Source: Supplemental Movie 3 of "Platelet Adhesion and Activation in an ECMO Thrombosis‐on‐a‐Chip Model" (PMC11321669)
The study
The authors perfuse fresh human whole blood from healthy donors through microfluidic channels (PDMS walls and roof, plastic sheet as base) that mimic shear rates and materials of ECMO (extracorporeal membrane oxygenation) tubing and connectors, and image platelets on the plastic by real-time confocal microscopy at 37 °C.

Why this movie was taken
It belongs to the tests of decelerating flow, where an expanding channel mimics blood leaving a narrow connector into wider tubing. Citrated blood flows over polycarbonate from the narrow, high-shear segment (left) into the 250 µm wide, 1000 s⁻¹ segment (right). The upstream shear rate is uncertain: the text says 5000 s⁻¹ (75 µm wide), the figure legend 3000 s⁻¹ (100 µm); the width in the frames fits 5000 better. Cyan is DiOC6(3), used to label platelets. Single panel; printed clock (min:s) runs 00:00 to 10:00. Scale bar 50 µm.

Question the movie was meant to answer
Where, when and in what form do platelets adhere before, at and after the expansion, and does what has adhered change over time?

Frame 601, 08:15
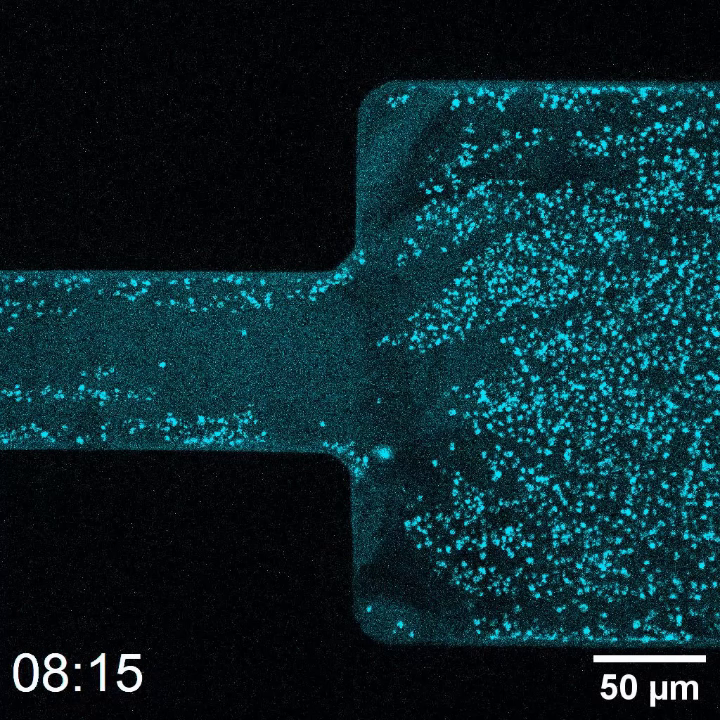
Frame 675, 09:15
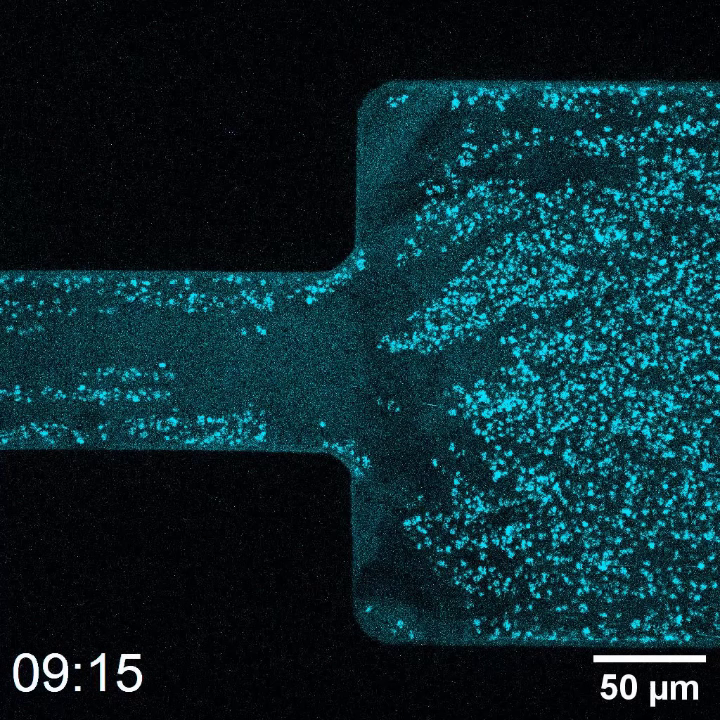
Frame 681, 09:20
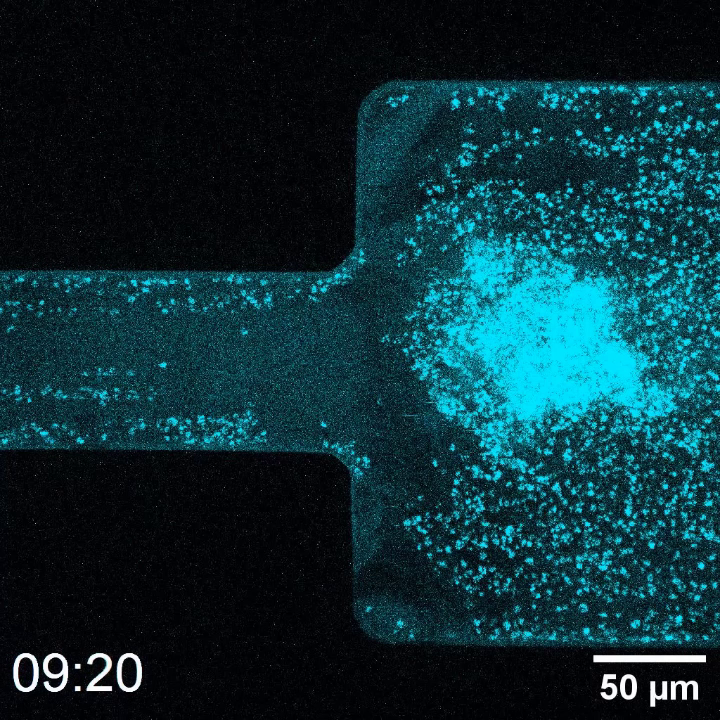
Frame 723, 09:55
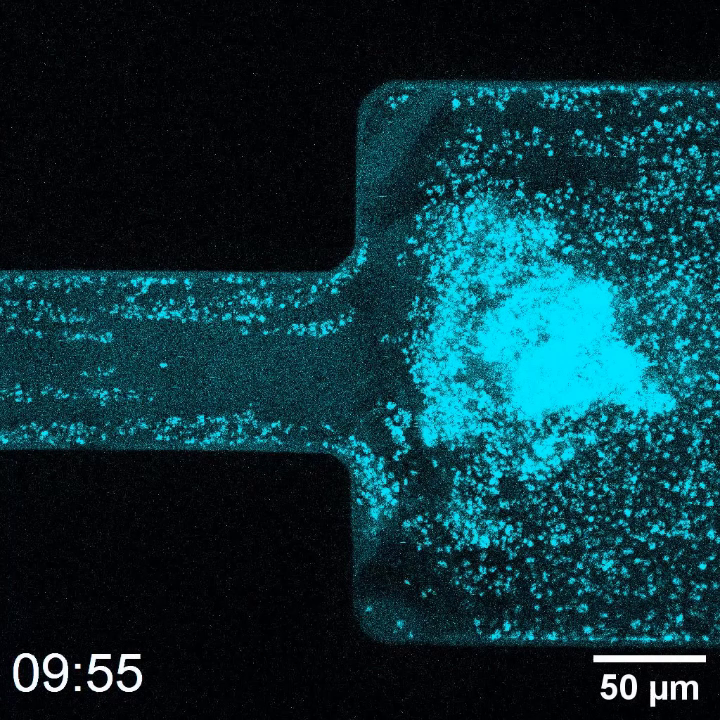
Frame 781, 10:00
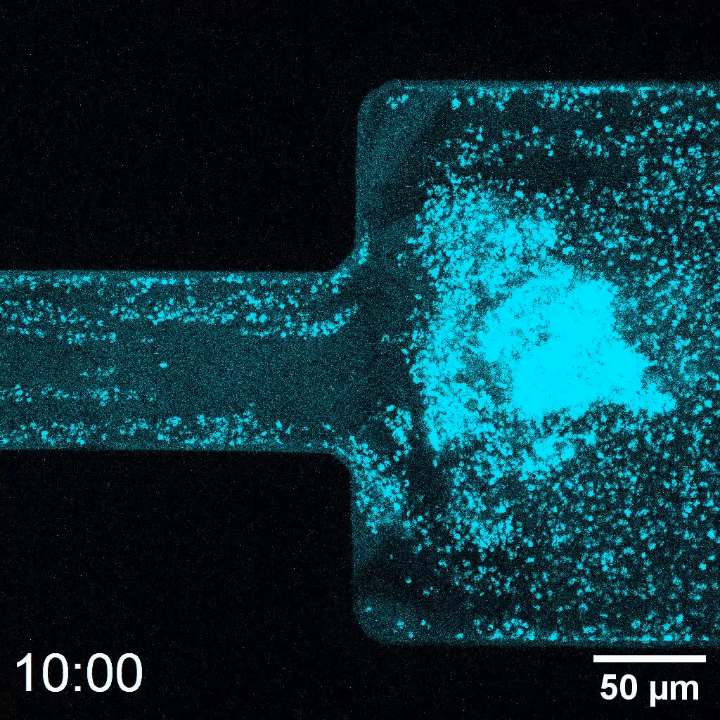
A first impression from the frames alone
A platelet-rich mass about 80 µm across appears within one 5 s step and stays anchored. Seen: at 09:15 the region holds a carpet of separate platelets, and at 09:20 a dense mass covers it. Its downstream edge and pointed tail then keep their place to 10:00. Inference: single-cell capture had taken minutes to fill small gaps, so the mass was most likely carried in as an embolus, or the carpet peeled and bunched. Either route in citrated blood would be a different failure mode from the gradual carpet, and bears on how deceleration after a connector could trap emboli.

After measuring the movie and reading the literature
Ready-made platelet clump lands after channel widening
Between two pictures taken 5 seconds apart, a dense platelet clump with a core about 75 µm across appears on the plastic just past the point where the channel widens and stays put; it was most likely carried in by the blood, and the authors already show and discuss it.

Blood leaving a narrow channel over polycarbonate first lays down a slowly thickening carpet of single platelets. Between the images at 09:15 and 09:20 a dense platelet mass is simply there: dense area jumps by 6773 µm2, against 1044 µm2 in the next largest step. Its core is 74 x 63 µm on arrival and its centre then moves about 3 µm. The first reader's observation holds, for 1 event in 1 expansion movie.

What could not be tested comes first. The mass was not caught in transit, images are 5 s apart, and one event cannot show that deceleration trapped it. Blood was drawn from an open reservoir, so a clot from the blood draw would look the same.

An imaging fault is unlikely: drift is at most 0.3 px and the distant carpet persists. Bunching of the local carpet is also unlikely: footprint signal rises at least 2.8-fold, spots outside do not fall in number in any ring, and there is no inward displacement (-0.12 +/- 0.11 px, n=277). One measurement goes the other way: spots beside the mass are re-found less often, 79-80% at the step and 72-79% after, against 81-96% before. Sharpness slips slightly too, so this may be focus or overgrowth, but some disturbance is not excluded.

Arrival of a ready-made aggregate is therefore the best reading, about 80%. Growth afterwards is on the upstream face (1344 to 3361 µm2), as when passing platelets catch on an obstacle. One small clump, 7-8 µm, is seen creeping along the high-shear segment about a minute earlier; it shows that clumps travel here, no more. In the constriction movie two masses also appear within one step. With the same measure, 0 of 5 straight panels show a comparable mass, the dimmest being noisy, and 0 of 2 panels in Movie 4, with its smaller field. My first check of the straight channels was too insensitive and is withdrawn.

The paper already reports it. Section 2.4 describes the aggregate adhering and binding platelets; Figure 4D shows the channel at 560 and 565 s; Figure 4E counts 1 of 22 polycarbonate channels and 0 of 24 PVC. Figure S4 shows three expansions without a mass. The Discussion says that the origin, blood collection or flow, could not be verified. The connector studies opened describe gradual outlet thrombus. The event is real, rare and reported; its source remains open.

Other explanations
Rapid assembly in place within 5 s: about 10%. For: fast upstream-side gain in the next step (1044 µm2, 15% of the landing step). Against: it decays at once (342 or less), no precursor at 09:15. Not excluded at 5 s sampling.
Carpet peeled and bunched: about 5%. For: retention near the mass falls and the carpet under it can no longer be followed (correlation 0.37), which overlying cover would also give. Against: no bare patch, no loss of spots, no inward displacement, added signal. Carpet peeled upstream, outside the field, would count as an embolus and cannot be told apart.
Bubble, focus jump, splice or display change: about 3%. Against: platelet-grained bright mass, walls and distant carpet unchanged to 0.3 px.
Flow stop or restart: about 2%. Streaks occur afterwards (0-4 per image) but are too few to measure flow; no flow log.
Clot from the blood draw or the open inlet reservoir is a source of the embolus, not a rival to arrival; not separable.

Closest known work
Nearest: PMC11321669 (source, opened), the same event in the same channel, plotted, counted, with the origin left open. Nothing substantial is left as new.
PMC5720586 (passages opened): thrombus at a connector outlet, porcine blood, OCT; same place, but gradual over 50 min.
PMC5686247 (passages opened): human blood, connector inlet and outlet, gradual over 10-60 min.
PMC6627598 (passages opened): collagen stenoses, larger thrombi in inlet/outlet regions, cycles of unstable adhesion and embolism; growth rather than one-step landing.
PMC12581891 (passages opened): thrombus size rises with vorticity behind expansions.
PMC7596481: seen in a search list only.

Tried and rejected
First straight-channel check withdrawn: its threshold missed a carpet plainly visible in the 500 s-1 panel, so its negative did not count. A lower threshold saw the carpet but could not separate the mass from ordinary steps. The dense-patch measure finds both visible landings, so its negatives count, except in the dim 5000 s-1 panel. Covered-area steps in Movie 4 at frame 469 coincide with the appearance of printed arrows and text by frame 501, read as annotation. Streaks as flow meter: too few. Brightness as thickness: near ceiling. Transient-object detector finds visible clumps in the constriction movie.

